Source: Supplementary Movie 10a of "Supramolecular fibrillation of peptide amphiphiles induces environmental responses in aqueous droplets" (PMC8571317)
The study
The authors load water droplets in oil (dodecane with the surfactant Span 80) with a soluble peptide, PC8. Octanal (T8) added to the oil can react with it to give a peptide amphiphile designed to assemble into fibres. They test what this does to droplets. There are no cells.

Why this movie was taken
Two droplet populations, both containing PC8 and Thioflavin T, are mixed on a slide and given T8. One holds glucose oxidase tagged with DyLight 405 (blue) and Amplex Red; the other holds horseradish peroxidase and glucose, with no blue tag. Green is Thioflavin T, which reports peptide β-sheet assemblies. Red is resorufin, made from non-fluorescent Amplex Red only if both enzyme steps run. Single-panel epifluorescence overlay, 11 frames; scale bar 100 µm. Stated length and speed (10 s at 30x) give about 300 s; the stated 2 frames per second does not fit the frame count, so the interval (probably about 30 s) is unsure.

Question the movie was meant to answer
After T8 addition, do the green, red and blue signals change, and in which droplets and where?

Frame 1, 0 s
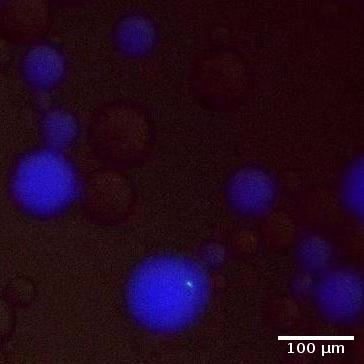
The system is a cell-free model of communication between compartments: surfactant-stabilised water droplets in oil, each holding half of an enzyme cascade. Glucose oxidase turns glucose and oxygen into hydrogen peroxide, which horseradish peroxidase uses to oxidise Amplex Red to resorufin. Glucose oxidase and Amplex Red sit in one population, peroxidase and glucose in the other, so resorufin requires material to pass between droplets, whether by merging, transfer across the oil or contact. The experiment asks whether T8, arriving from the oil and reacting with PC8, makes an amphiphile that assembles, and whether this couples the two populations.

At this point the populations still look separate. DyLight 405 fills some droplets throughout, so glucose oxidase is dissolved in their interiors; the larger ones look brighter, probably because epifluorescence collects light through more depth. Untagged neighbours, presumably the peroxidase–glucose droplets, remain dim, even where they lie close to tagged ones. Thioflavin T shows no clear fibre network or rim, and resorufin is no more than a faint haze, so neither extensive β-sheet assembly nor a running cascade is evident. One bright speck in the largest tagged droplet could be an early peptide assembly or an enzyme or dye aggregate; this frame cannot distinguish them.

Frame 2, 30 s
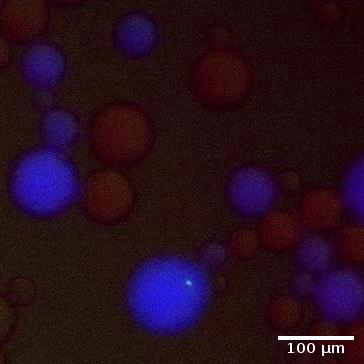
The cascade's product appears to be forming, mainly in the untagged, peroxidase-bearing droplets. Resorufin signal rises through the interiors of nearly all of them, while DyLight 405 stays confined to the tagged droplets and no merging is visible. This argues against wholesale mixing and suggests that small molecules are crossing: Amplex Red, being fairly hydrophobic, could partition through the oil or ride in Span 80 micelles to the peroxidase.

Untagged droplets packed among tagged neighbours gain about as much signal as the larger untagged pair of the trio. Because the packed droplets are smaller and thinner, their resorufin is probably more concentrated. Some tagged neighbours there turn slightly positive too, perhaps by product leaking back, as resorufin does between surfactant-stabilised droplets in fluorinated oil (PMC6778136). Fairly isolated untagged droplets brighten as well, so direct contact may not be required. A full cascade also needs glucose to reach glucose oxidase and peroxide to reach peroxidase; trace peroxide or light-driven oxidation of Amplex Red (PMC7954804) could contribute.

Thioflavin T signal rises by a few per cent of the display range, but equally in the oil, so this is not peptide assembly. There are no fibres or rims, and the speck persists without growing. Resorufin therefore appears before visible assembly.

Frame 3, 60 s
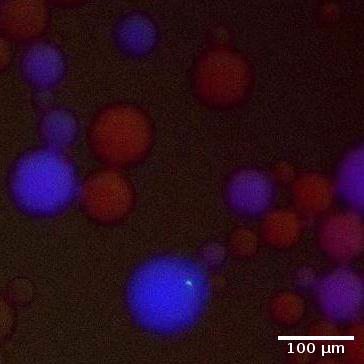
Two droplets of opposite type have probably coalesced in the crowded cluster, giving a direct route for mixing the two halves of the cascade. A tagged droplet and its untagged neighbour are gone. Where they sat there is now one larger droplet carrying both DyLight 405 and resorufin throughout, about as large as their combined volumes would make it. Fusion itself fell between frames, and neighbours have shifted, so a droplet drifting in is possible but less likely. Its resorufin is not clearly brighter than in unfused untagged droplets, so this frame does not show that fusion accelerated the cascade.

Elsewhere resorufin keeps rising without fusion, in most untagged droplets and also in tagged ones within the cluster, while several tagged droplets outside it change little. That dependence on neighbours supports local exchange of small molecules, with resorufin or its precursors moving both ways. Thioflavin T still reveals no fibre network, so peptide assembly cannot yet be credited with the fusion.

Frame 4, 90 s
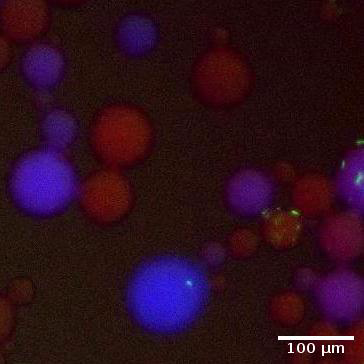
Peptide assembly has now become visible, starting in only a few droplets. Bright Thioflavin T-positive clumps, absent 30 s ago, stud an untagged droplet in the crowded cluster and a tagged one at the field's edge. β-sheet-rich material can therefore form in both populations, as expected since both hold PC8. Several clumps lie at or just beyond the droplet margin, including beside a tagged neighbour. This fits assembly near the interface, where T8 from the oil meets PC8, though clumps seen over the interior could be inside or on the curved surface. Most droplets still lack clumps, suggesting rare nucleation followed by fast growth, or uneven T8 supply.

Resorufin meanwhile keeps spreading into tagged droplets, now including those in the looser group that had changed little. Most of these show no assemblies, so this exchange does not need visible ones. The two assembling droplets show no obvious resorufin jump, and no new fusion is evident.

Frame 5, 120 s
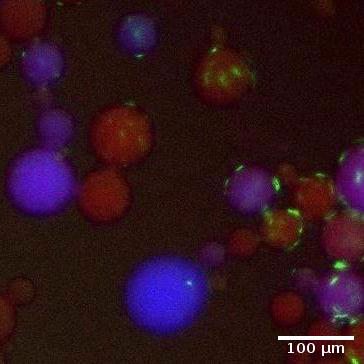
Peptide assembly has spread from a few droplets to much of the field within one interval. Thioflavin T-positive clumps now mark both populations, including fairly isolated droplets that had none, so β-sheet material forms without droplet contact. This fits T8 arriving through the oil and droplets nucleating after different lags. Size alone does not set the lag: the largest tagged droplet still shows only its original speck, while large untagged ones have assembled.

Assembly is not only marginal. In many of the droplets that switch on, Thioflavin T also rises about threefold across the whole interior, between the clumps, while droplets still lagging stay dark. Finer fibres are therefore probably dispersed through the droplet or over its curved surface, which epifluorescence cannot separate. Many bright assemblies are short bundles along margins, and some sit in gaps between neighbours, so the interface, where the amphiphilic PC8–T8 product should collect, remains a likely growth site. Whether any bundle bridges two droplets cannot be resolved.

Resorufin rises only modestly, mainly in tagged droplets, with no consistent jump where assemblies appeared. No new fusion is evident, so widespread assembly has not yet caused obvious merging or faster exchange.

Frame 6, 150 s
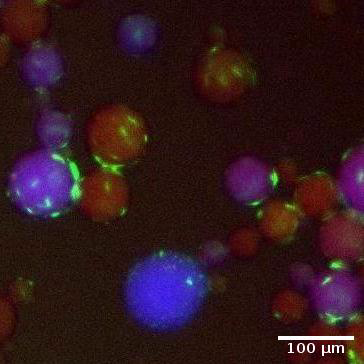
Peptide assembly has now reached droplets that were lagging, and its largest bundles sit where droplets meet. In the trio of one tagged and two untagged droplets, Thioflavin T-positive bundles fill the junction between tagged and untagged neighbours and the gap between the two untagged ones, where almost none were visible 30 s ago. Their interiors brighten two- to threefold in the same interval, so assembly switches on through or around the whole droplet, not only at the junction. The largest tagged droplet gains small marginal assemblies and a weaker interior rise, so it was delayed rather than unable to assemble.

Elsewhere, bundles leave some free margins: one cluster droplet now carries them mainly facing its neighbours, and an isolated tagged droplet loses its marginal bundle. Bundles therefore probably slide along a fluid interface or turn with the droplet, and may lodge in junctions where capillary forces or stickiness hold them, in addition to growing there.

The joined droplets stay separate, with DyLight 405 still confined. Resorufin rises in the trio's tagged droplet only slightly faster than before the bundles appeared, and it also rises in other tagged droplets, including the largest, so a bridging role for fibres remains unproven.

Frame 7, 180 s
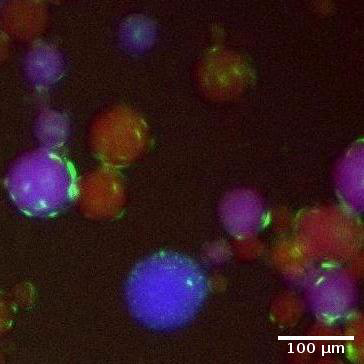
An untagged droplet in the crowded cluster has probably coalesced with its mixed neighbour, likely the product of the earlier fusion. Both are replaced by one larger droplet, at least their combined size, in which DyLight 405 looks weaker relative to resorufin, as expected if untagged contents diluted the tagged enzyme. Its blurred, crowded margin means a third partner cannot be excluded. Marginal Thioflavin T-positive bundles on the untagged partner did not prevent merging, and some remain on the new droplet's edge. Whether assemblies helped rupture the surfactant film is unclear, since the first fusion came before any were visible.

The rest of the cluster rearranged too. A tagged droplet and its small untagged neighbour moved roughly 40 µm together, keeping a bundle between them. This fits adhesion through the bundle, though flow from the collapse could carry them jointly.

In the trio, droplets stay separate while the bundle between the untagged pair dims, so it may have shifted or left focus. Resorufin edges up in all three. It is still low in the largest tagged droplet but has climbed there in every interval, so exchange reaches it too, only more slowly.

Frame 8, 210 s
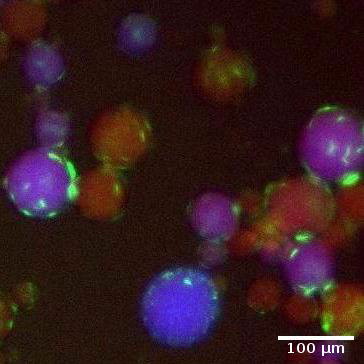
The crowded cluster now moves as a connected raft, which suggests that its droplets adhere. Most members, including the mixed droplet, tagged droplets and small untagged ones, travel roughly 35-50 µm in broadly the same direction, and the Thioflavin T-positive bundles at several contacts travel with them. The trio stays put, so this is not stage drift. A shared oil flow, perhaps from a collapse outside the field, could also carry packed droplets, so fibre bridging is not proven. Contacts are not rigid: the tagged droplet at the raft's edge keeps its bundled neighbour but shifts around another.

The largest tagged droplet moves the opposite way, by nearly 30 µm. Its bright speck changes place within it and small assemblies have redistributed or grown along its margin, fitting a rolling droplet or mobile assemblies. Its resorufin rises again, continuing a climb that began before it assembled, while signal in most other droplets has levelled off. Late exchange into this droplet therefore still runs, and its strong DyLight 405 can hide the gain in the overlay.

No new fusion is evident and DyLight 405 stays confined. The levelling elsewhere suggests that those droplets are nearing a plateau.

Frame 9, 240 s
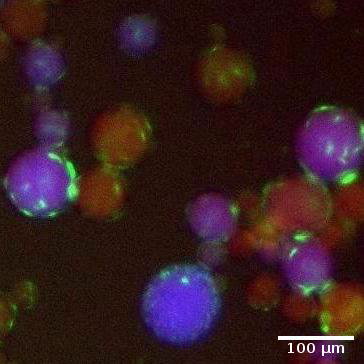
The system has settled into a nearly static state: no droplets fuse, DyLight 405 stays confined to the droplets that held it, and the peptide bundles hardly grow. The crowded raft drifts only about 3-5 µm, against tens of micrometres in the previous interval. Its members keep their neighbours, and the large Thioflavin T-positive bundles at their contacts keep their positions and orientations. This fits adhesive junctions, though packed droplets in still oil would also hold together, so the earlier travel was probably a pulse of flow.

Thioflavin T outlines the mixed droplet's margin slightly more clearly, which could be slow interfacial assembly or a small focus change. Assembly is probably slowing as PC8 or local T8 runs down.

Resorufin is almost steady in most droplets but still climbs in the largest tagged one, by about as much as in any earlier interval. That droplet now exceeds several smaller tagged ones, though its greater depth adds to its signal, so its concentration may still be lower. The plateau elsewhere is therefore local: oxygen, Amplex Red or glucose may be limiting there, gain and loss may balance, or bleaching may mask slow production.

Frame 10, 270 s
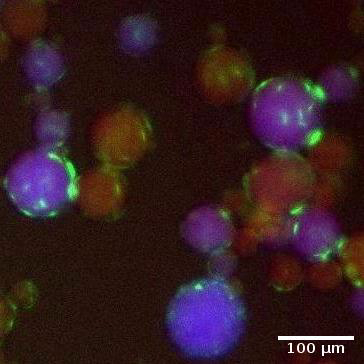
The crowded cluster, nearly still 30 s ago, now swings round by about 25° and travels as an almost rigid body, the best evidence so far that its droplets adhere. Distances between its main tagged droplets change by only about 2%. Thioflavin T-positive bundles turn through a similar angle with the droplets that bear them, so the droplets neither slide nor roll much against one another. The largest tagged droplet, which earlier moved the opposite way, swings with the raft through a small intervening droplet, by about 20°. Peptide bundles at contacts may be the glue, but surfactant-mediated stickiness or swirling oil could contribute. The trio stays put, so the drive is local and intermittent.

Despite this disturbance no fusion is evident and DyLight 405 stays confined. One small untagged droplet shows a clearer marginal assembly, by growth or by turning into focus. Resorufin now falls slightly in most droplets of both populations, including the trio, which did not move, so refocusing alone cannot explain it. Bleaching or loss into the oil is outpacing any new production there; the largest tagged droplet merely holds level.

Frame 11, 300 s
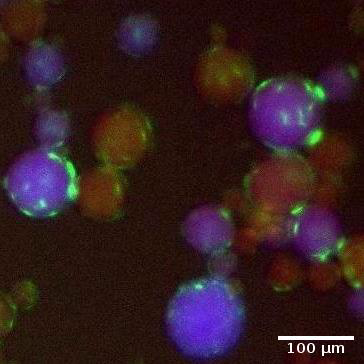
The system has come to rest again, with droplets joined in clusters but their enzyme-bearing interiors still mostly separate. After its swing, the raft shifts only a few micrometres. Thioflavin T-positive bundles keep their places at the contacts, with no clear growth, so the arrangement survived the disturbance. This fits adhesion, though still oil would also leave packed droplets in place.

No droplets fuse, and DyLight 405 stays confined, so glucose oxidase is not detectably escaping. Resorufin dims again in most droplets of both populations, which fits a spent or oxygen-limited cascade with bleaching or leakage. The largest tagged droplet, by contrast, holds or edges up, the late end of its slow, steady climb.

Across the movie, most of the rise in the larger untagged droplets that could be followed was over by the first visible assembly, but in most tagged droplets about a third to four-fifths came afterwards. Small-molecule exchange is therefore well supported. The study's T8-free control movie shows no Thioflavin T clumps and only a barely detectable resorufin rise on its own display scale. The fast signal thus probably depends on T8, but whether through fibres, early invisible assemblies or T8 itself is open.

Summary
This cell-free system splits an enzyme cascade between water droplets in oil. Glucose oxidase makes hydrogen peroxide, which peroxidase uses to oxidise Amplex Red to resorufin. Because substrates and enzymes start apart, making resorufin this way requires exchange between droplets.

Times are approximate. At 0 s resorufin is barely detectable. By 30 s it appears mainly in untagged, peroxidase-bearing droplets, and by 60-90 s it spreads into many tagged ones, while glucose oxidase stays put. Small molecules therefore probably cross the oil or contacts, with resorufin or its precursors reaching tagged droplets.

Thioflavin T-positive assemblies appear in a few droplets at 90 s and are widespread by 120-150 s. Bright bundles collect at margins and junctions, and a diffuse signal rises across droplet interiors in the same intervals, as expected if T8 from the oil reacts with PC8 to form an assembling amphiphile. Two coalescences probably occur, by 60 s and by 180 s. From 210 s the crowded cluster moves as a connected raft, turning almost rigidly by 270 s and resting by 300 s, which suggests adhesion.

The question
All three signals can be followed, but their causes are only partly answered. Resorufin rises first in untagged droplets (30-90 s), then in tagged ones (mostly 60-180 s). Most droplets plateau by 180-240 s and dim slightly afterwards, while the largest tagged droplet climbs slowly until at least 240 s. Thioflavin T rises later in both populations, as clumps and bundles at margins and contacts plus a diffuse interior signal (90-150 s). DyLight 405 stays in tagged droplets throughout, except where probable fusion mixes contents (60 and 180 s), so the enzyme does not detectably escape.

The movie supports small-molecule exchange without general mixing. The study's T8-free control (Movie 11) shows no Thioflavin T assemblies and only a barely detectable resorufin rise, so the fast exchange probably needs T8. That visible fibres cause it is not shown, because resorufin comes first.

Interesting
1. Resorufin precedes visible assemblies here (30-60 s versus 90 s) and in Movie 10b, yet hardly rises without T8 in Movie 11. Early assemblies too small to see, or T8 itself in the oil, may open exchange. I am confident of the order, less of the T8 dependence, because the control's display scale and droplets differ. Matched exposures, and octanal with a peptide that cannot react, would separate these.

2. The largest tagged droplet lags rather than stays empty: it has about a fifth of its final resorufin rise at 90 s, against 40-70% of the peak rise in most other tagged droplets, and climbs until at least 240 s. Its larger volume may take longer to fill through its surface, or it may have few peroxidase-bearing neighbours. The lag is clear, but it is one droplet. Monodisperse droplets with controlled neighbours, measured confocally for concentration, would separate size from contact.

3. The raft turns by about 25° between 240 and 270 s, with bundles keeping their places at contacts, while the trio stays still. Bundles may glue droplets together, which I hold with moderate confidence, since surfactant stickiness or shared oil flow could do the same. Pulling droplet pairs apart with micropipettes, with and without T8, would measure adhesion.

